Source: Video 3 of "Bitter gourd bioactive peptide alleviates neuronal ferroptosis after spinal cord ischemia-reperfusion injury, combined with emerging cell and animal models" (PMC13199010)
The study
The authors use cobalt chloride (CoCl2, 60 µM) to mimic hypoxia chemically in BV-2 mouse microglial cells, alongside a rat model of spinal cord ischemia, and test what bitter gourd bioactive peptide (BGBP, a peptide fraction under 10 kDa; 1.6 mg/mL in culture) does in each.

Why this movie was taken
It is one of four live-cell recordings, one per condition: control, CoCl2, control + BGBP, CoCl2 + BGBP. The file number does not match the supplement's numbering (cell movies are listed there as S5-S8) and no label is visible in the frames, so the condition is unsure; file order would suggest control + BGBP. Cells were seeded at 5,000 per well in a 96-well plate, grown for 24 h, then treated and imaged in an Incucyte system. Single panel, phase contrast, greyscale, no fluorescent marker. One image every 4 h for 24 h; the file has 8 frames, about 7 distinct. Scale not given.

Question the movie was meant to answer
How do the number and shape of BV-2 cells in this well change, if at all, over 24 h under the given treatment?

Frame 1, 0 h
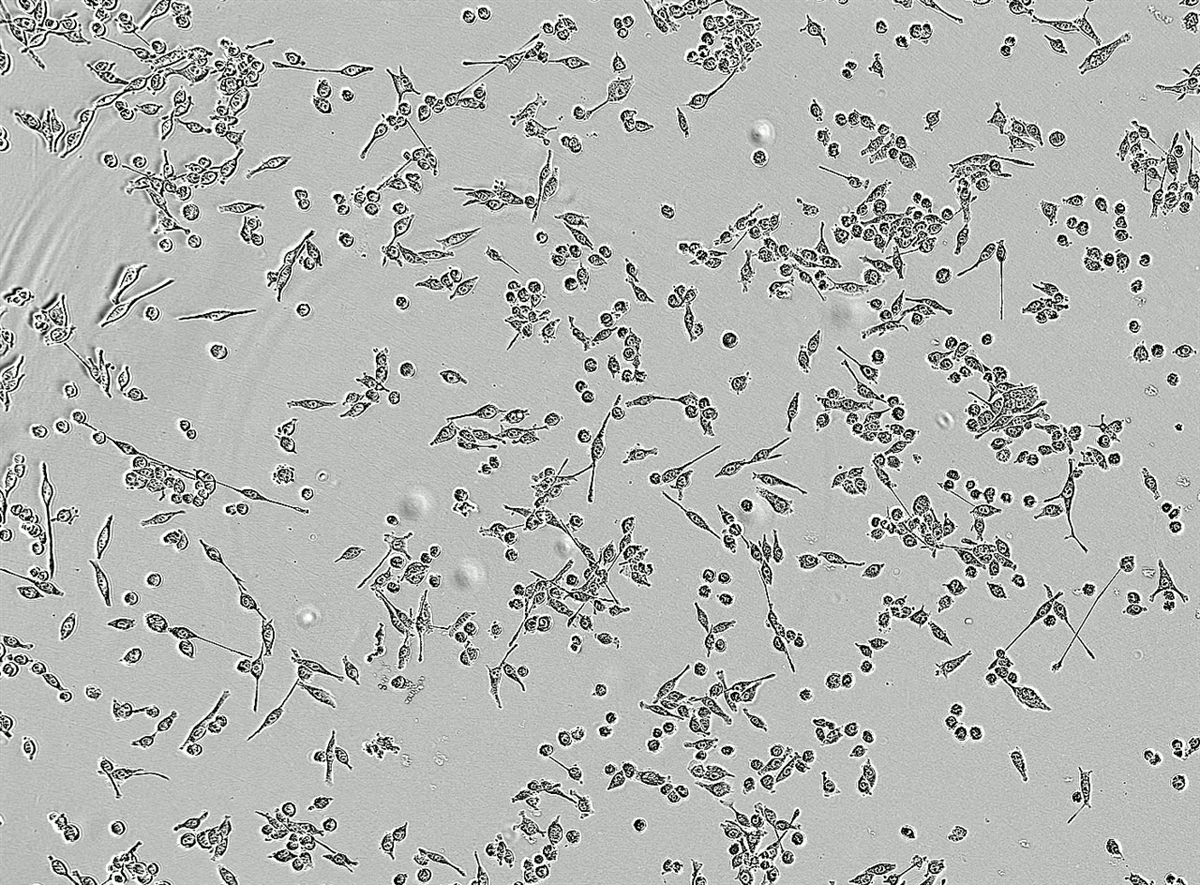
These are BV-2 cells, mouse microglia immortalised with raf/myc oncogenes, so they keep dividing without mitogens from a brain environment while retaining macrophage-like traits: they crawl, engulf debris and reshape their actin and microtubules when stimulated. Known from other work, CoCl2 inhibits the prolyl hydroxylases that mark HIF-1α for destruction, so cells mount a hypoxia response in normal oxygen and, at sufficient dose, suffer oxidative stress and death. The recording asks whether this well's treatment changes proliferation, survival or shape, but which treatment it received is uncertain.

At the start the population looks viable and well below confluence, with open substrate between groups. Two main forms coexist. Small round cells, singly or in clumps, are probably loosely attached, and some may be rounded for mitosis. Spindle-shaped cells are firmly adhered and extend one or two processes, a few of them several cell lengths long; a minority have three or more. This mixture is usual for unstimulated BV-2 cultures, so shape alone does not indicate activation. The clumps probably reflect daughters staying together after division during the 24 h of growth, plus uneven seeding. One cluster contains an unusually broad, granular cell, possibly multinucleate. Sparse granular debris suggests little death so far.

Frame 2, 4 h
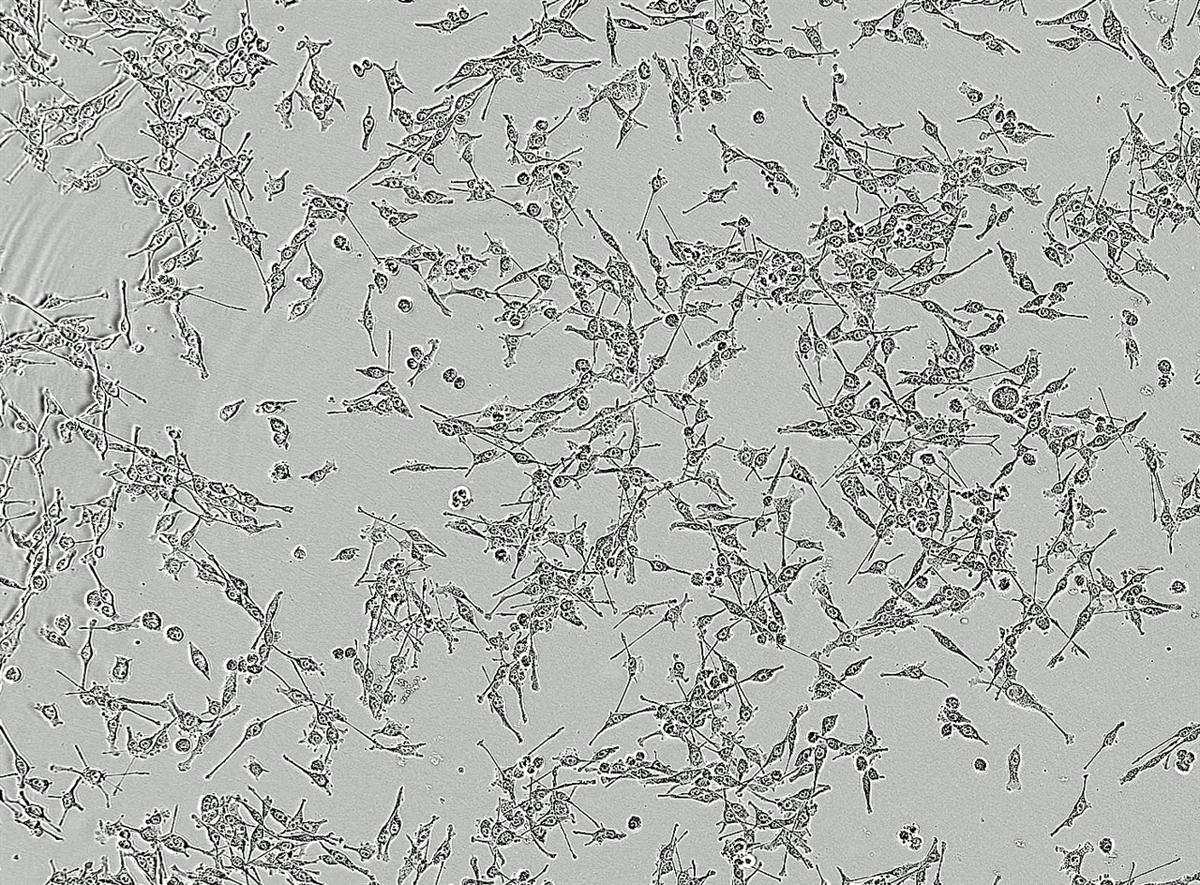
The BV-2 cells have spread and become strongly polarised: most round cells are gone, replaced by spindle-shaped or multi-process cells with long straight extensions and, in some, broad ruffled lamellipodia. Round outlines fall from over half of the cells to about a quarter. This probably reflects renewed integrin adhesion, with actin pushing the leading edges and microtubules supporting the processes. The cells have also moved, joining neighbours in a loose network around bare substrate.

Such a rapid, population-wide change fits recovery from cooling and medium exchange, when cells re-form adhesions and processes. Two other wells of the same experiment lose round cells and spread over the same 4 h, which favours a shared cause over an effect peculiar to this well's treatment. The 0 h roundness therefore may partly reflect handling rather than the resting mixture I described.

Covered area rises from about a third to a half of the field while cell bodies increase far less, so coverage alone would overstate proliferation. Widespread death is not evident. A very large round cell now sits near the earlier broad granular cell, possibly the same cell rounded up, though 4 h gaps prevent certainty.

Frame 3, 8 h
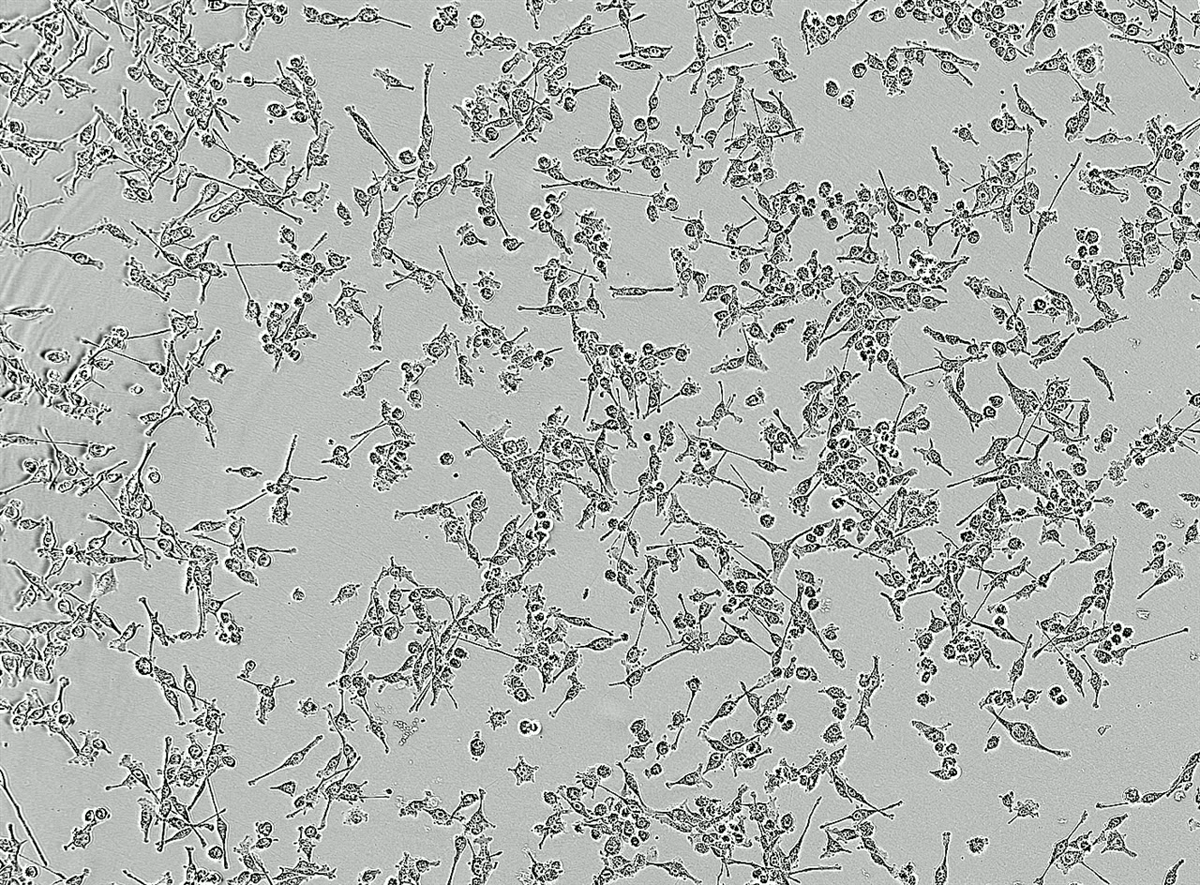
The BV-2 population has partly reversed its elongation: many cells have drawn in their long processes, leaving shorter, stubby or star-shaped bodies, and the process length per cell is down by roughly a fifth. Round cells are only slightly more frequent than at 4 h, far below their starting share, but many now sit in pairs and small clusters. Long spindles and ruffled edges persist, so most cells remain attached. The 4 h shape was therefore partly transient, not simply a return to a stable spread state.

Retraction probably involves actomyosin contraction and adhesion turnover. Some paired round cells may be new daughters, since dividing cells round up and then respread; cell bodies are more numerous although covered area has hardly changed. Division alone would not readily explain the widespread shortening. Two other wells of the experiment also shorten and round at this time, so a shared influence, such as medium, temperature or partly synchronous division, is likelier than this well's own treatment.

Cells have continued to migrate: some openings widened locally, yet bare substrate overall did not expand. A few compact, strongly refractile cells could be mitotic or dying, but there is no mass detachment or surge of debris. A small debris patch remains uncleared despite nearby cells.

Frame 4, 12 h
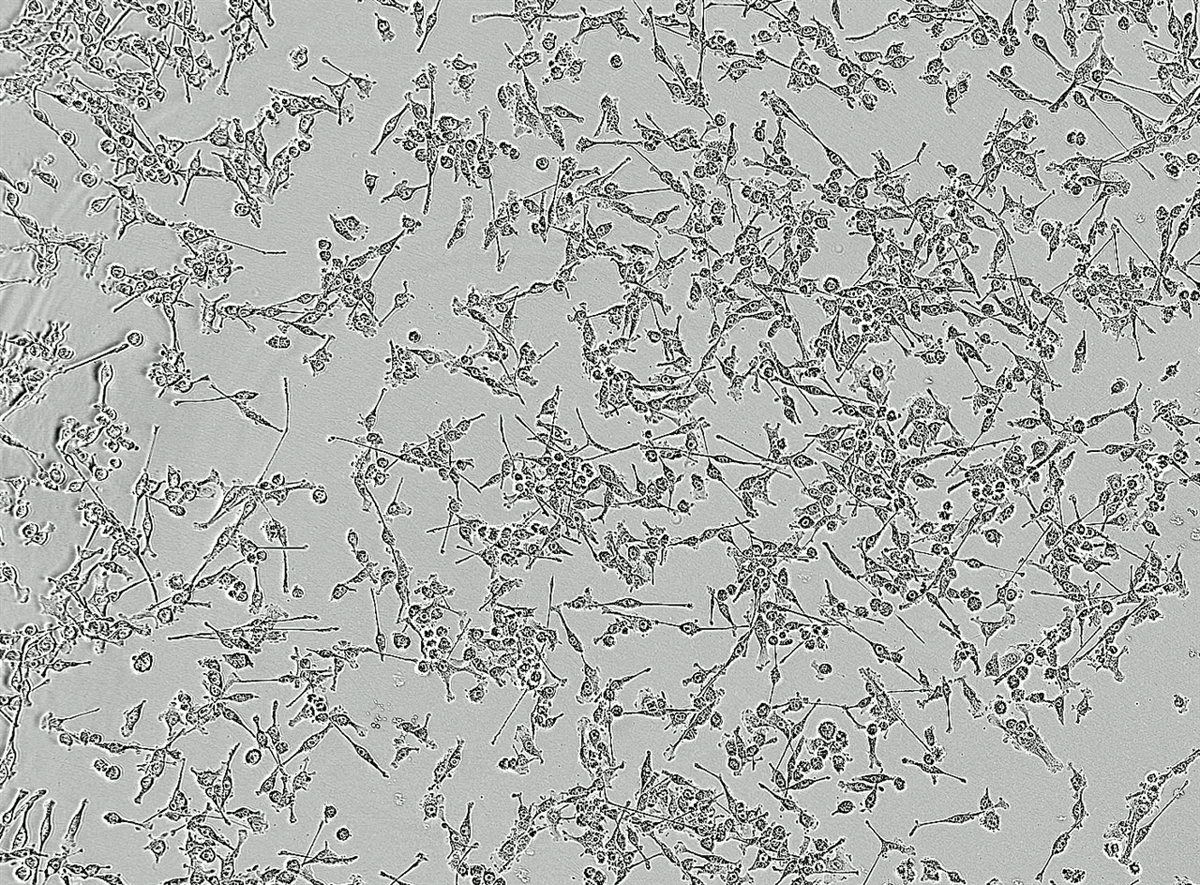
The BV-2 population is partly elongating again while becoming more crowded. Some cells that were stubby or star-shaped at 8 h have probably been replaced by the spindles with long, straight processes now seen alongside flattened cells with ruffled edges. The recovery is modest: process length per cell stays below its 4 h value, and round cells keep about the same share. Still, the 8 h retraction did not deepen, which argues against a steady slide toward rounding and detachment. Cells probably alternate between microtubule-supported extension and actomyosin-driven retraction as they crawl.

Cell bodies are visibly more numerous, by roughly a tenth, and covered area grows from about 53% to 60% of the field. Proliferation probably explains much of this, with earlier round pairs respreading as daughters, although migration into the field could contribute. Growth remains patchy: groups have merged through overlapping processes while bare substrate persists between them.

Refractile round clumps remain within dense groups and could be piled-up, mitotic or dying cells. Debris is still sparse, so any death is outweighed by gain. Two other wells of the experiment also gain cells in this interval, so growth alone does not identify the treatment.

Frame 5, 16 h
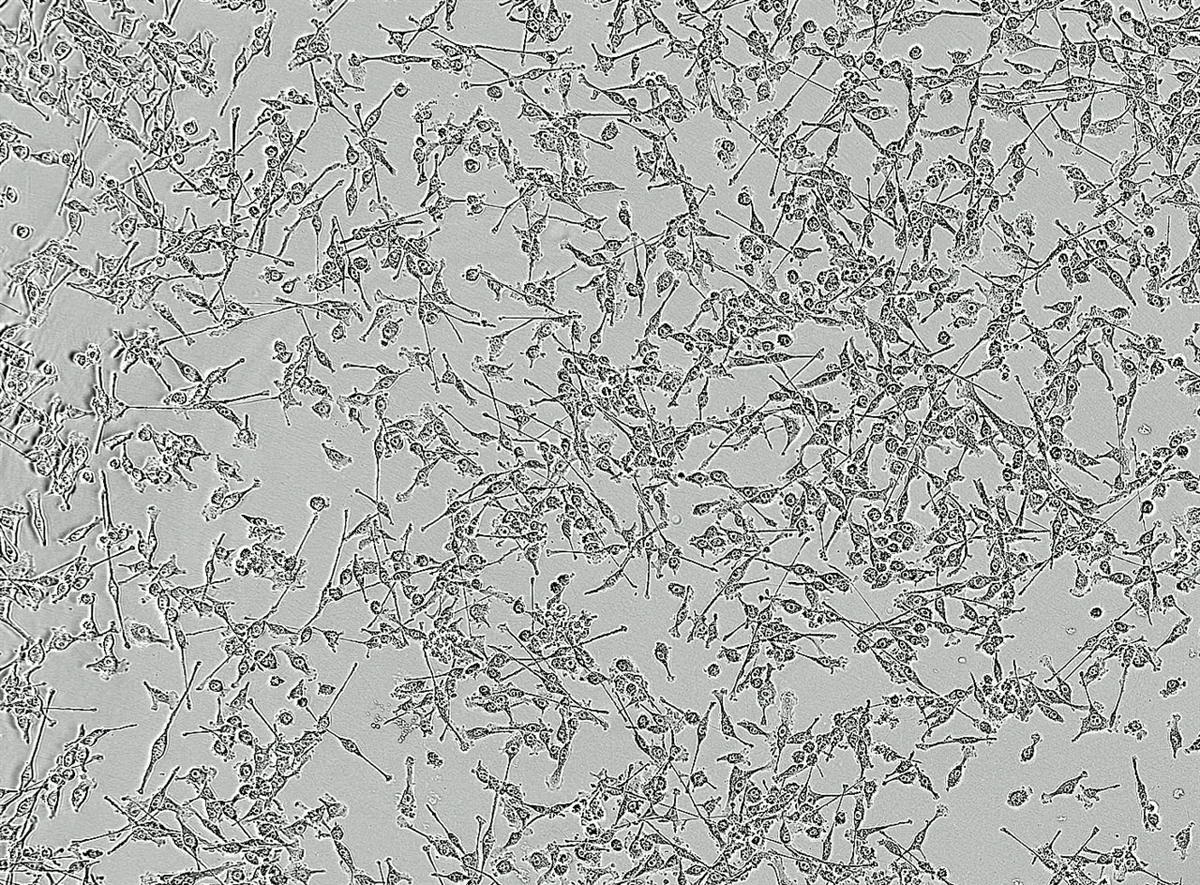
The BV-2 population keeps growing and is now dispersing: cell bodies are more numerous, and cells that were packed in groups at 12 h have moved into the spaces between, so the culture looks more like a continuous mesh with smaller bare areas. Proliferation combined with crawling probably explains this, because migration alone would thin the dense groups, yet these remain crowded.

Most cells stay elongated, their long straight processes crossing neighbours, while others spread flat enough to show a clear nucleus. The 8 h retraction has not recurred, so it now looks more like a single episode than part of a regular alternation.

Several refractile round clumps have loosened or disappeared, with no matching rise in debris. Their cells were therefore probably piled-up or recently divided and have respread, rather than dying, though individuals cannot be followed across 4 h. Scattered round cells persist, as expected in a dividing culture. Any toxicity in this well is not enough to stop net growth.

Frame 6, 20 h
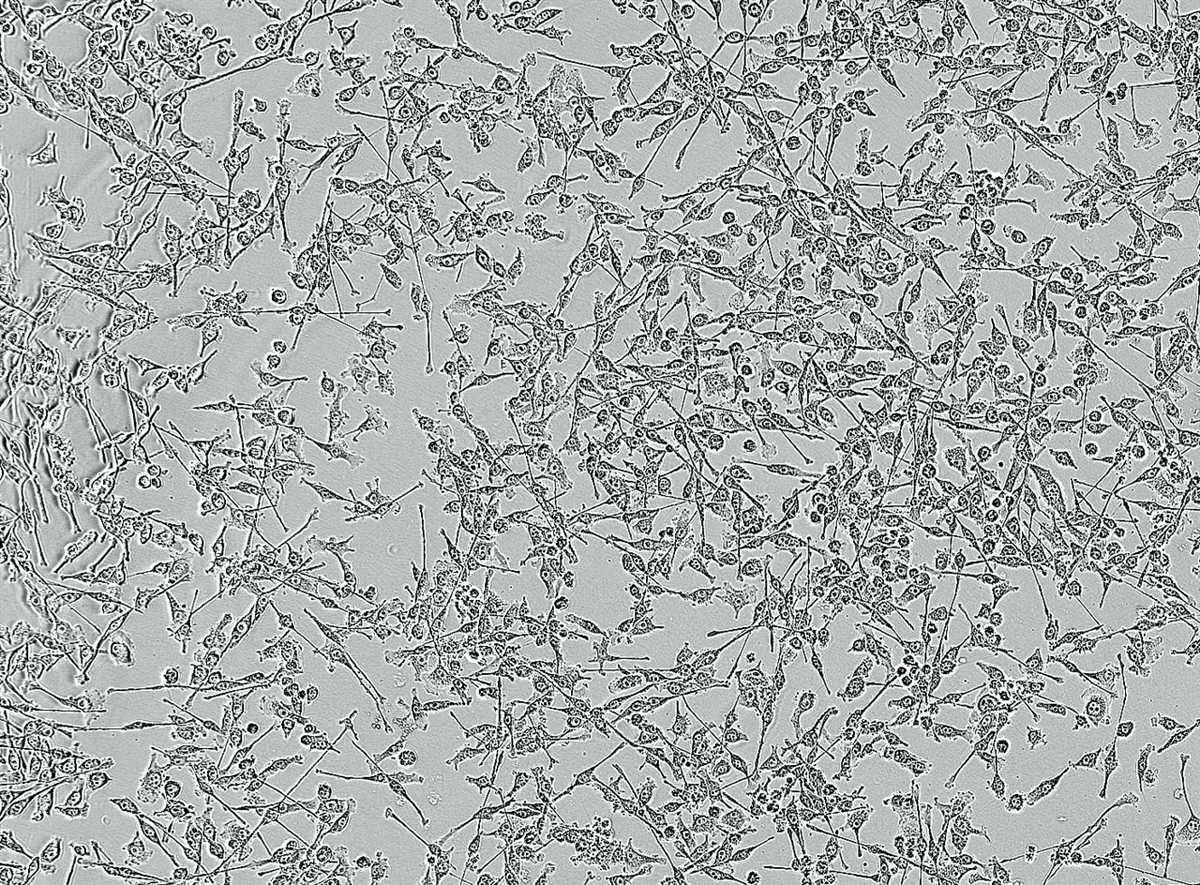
The BV-2 population is still growing and filling its remaining space: cell bodies are more numerous, and several areas that were bare at 16 h now hold spindles and flattened cells. The crowded groups have not thinned to supply these arrivals, so proliferation with outward crawling remains the best explanation, with no clear sign yet of a growth plateau.

Crowding has not made the cells uniform or drawn them into a sheet. They stay individual, with long processes crossing neighbours, as expected of macrophage-like cells that form few stable junctions. Among them, more cells appear broadly spread, with an obvious nucleus and granular cytoplasm. This could reflect stronger adhesion or mild activation, which shape alone cannot distinguish.

Round refractile cells are scattered singly, in pairs and in small clumps, and many are probably dividing or newly divided. A few small, dense bodies may be dying cells, but debris remains sparse, so loss is still well below gain.

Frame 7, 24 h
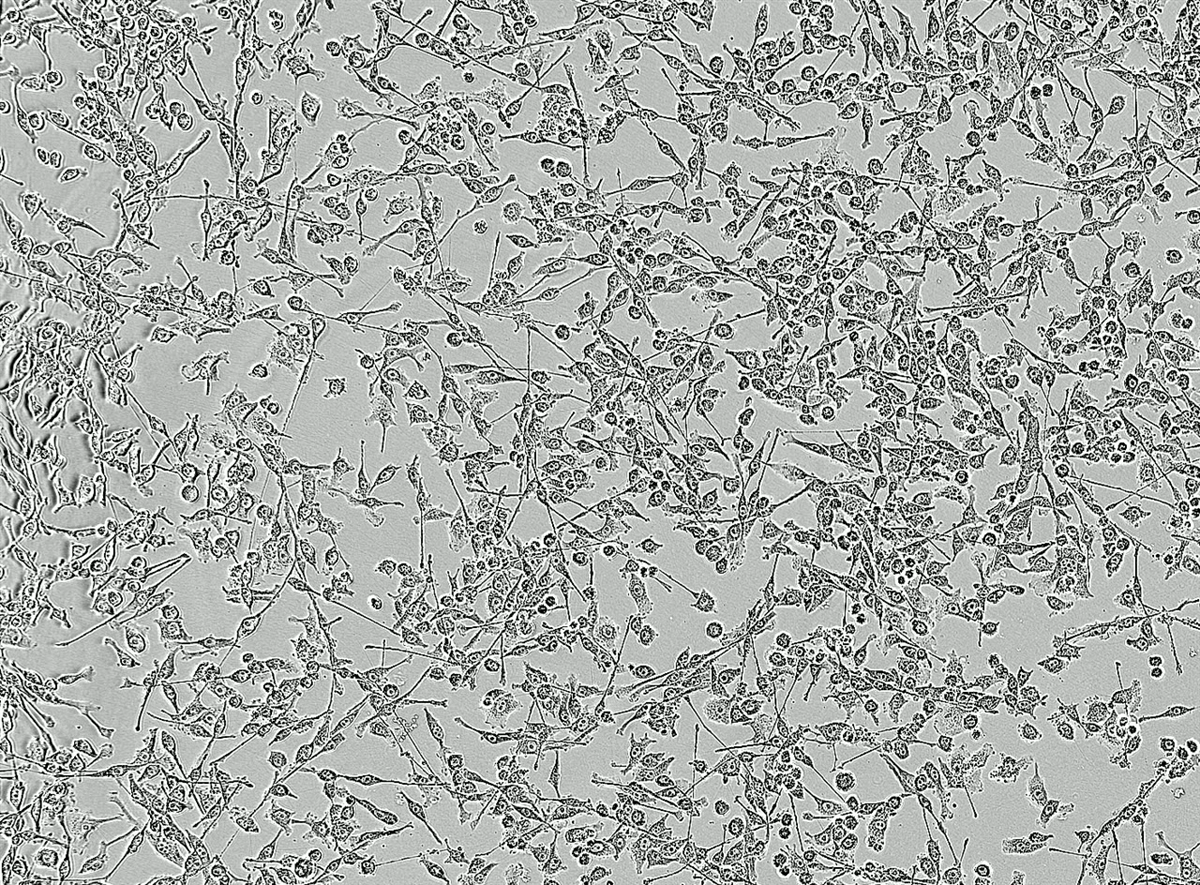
The BV-2 cells have partly shortened while their number keeps rising: rounded and stubby cells, many in pairs or tight clumps, are somewhat more common than at 20 h, and each cell carries less long process. Rounder cells occupy less area, so coverage stays near three quarters of the field although cell bodies are slightly more numerous. Some gaps have opened locally, but several sparse areas have filled and cells are spread more evenly than at 20 h, as expected if division and crawling continue. A late slowing of growth is possible but unproven, because overlapping cells are hard to count.

This resembles a milder version of the 8 h shortening, so my 16 h view of that as a single episode now looks doubtful. Unlike the 8 h change, it is not shared by two other wells of the experiment, one of them denser, so plate-wide handling or crowding alone is a weak explanation. Many round pairs are probably new daughters; local medium change or treatment remains possible. A few small, dense bodies could be dying, but debris remains sparse and most cells stay attached.

Over 24 h the population has grown to roughly twice its starting number or more while keeping mixed, reversible shapes. That argues against strong net toxicity in this well, but cannot identify its treatment.

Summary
BV-2 cells are immortalised microglia that divide while crawling, extending processes through actin and microtubule remodelling and retracting them through actomyosin contraction. At 0 h they form a sparse mixture of round cells, clumps and spindles. By 4 h most have spread and elongated, probably re-adhering after handling, since two other wells of the experiment do the same. At 8 h many shorten into stubby or star-shaped forms, with only a small rise in round cells, and from 12 to 20 h long spindles and ruffled, flattened cells partly return. Cell bodies become more numerous throughout and occupy former gaps while dense groups remain crowded, so proliferation with outward crawling is the best explanation. At 24 h cells are again somewhat rounder and shorter; number still edges up, coverage levels off near three quarters of the field, and sparse areas continue to fill. Individual divisions cannot be followed at 4 h intervals. Debris stays sparse and most cells remain attached, so gain clearly exceeds any loss. Whether the 24 h rounding reverses is unknown.

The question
The movie answers partly. Cell number rises at every step, to roughly twice the start or more, and coverage goes from about 34% to 75%; crowding makes late counts too low, so a slowing after 20 h cannot be judged. Shape changes without a single direction: spreading by 4 h, shortening at 8 h, partial elongation from 12 to 20 h, and mild rounding at 24 h. Round, spindle and flattened cells coexist throughout, so shape does not establish activation. In other work 50 µM CoCl2 roughly halved BV-2 viability in 24 h and made cells more ramified (PMC11939723), though in serum-free medium. This well shows no strong net toxicity, which would fit control or control + BGBP, but also effective protection from CoCl2, or a CoCl2 dose that merely slows growth. Two other cell wells of the experiment also about double, and none is labelled; files 1, 2 and 4 show rats, so file order does not support control + BGBP. Any treatment effect needs labelled wells, replicates and counts.

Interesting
1. Many cells shorten together at 8 h, in this well and in two others, which points to a shared cause such as partial cell-cycle synchrony, temperature or medium. The milder 24 h rounding appears only in this well. I am fairly sure of the 8 h change, less so of the 24 h one, and not of any cause or rhythm. Imaging every 10 minutes with a FUCCI cell-cycle reporter and temperature logging would test it.

2. A few very large cells appear, including a broad granular one at 0 h that is possibly multinucleate. They could arise from fusion, failed cytokinesis or engulfment of neighbours, or be tight clumps. Confidence is low. Nuclear and membrane labels, with mixed two-colour populations to detect fusion, would separate these.

3. Cells lie more clustered than chance would give up to 20 h despite active crawling, yet by 24 h their spacing is nearly random as gaps fill. Adhesion between daughters or mutual attraction could hold early groups together, with crowding later pushing cells outward. The early patchiness is clear, its cause a guess, and late evenness may be exaggerated by undercounting in crowds. Tracking cells on uniform coatings, with and without chemokine-receptor blockade, would test it.

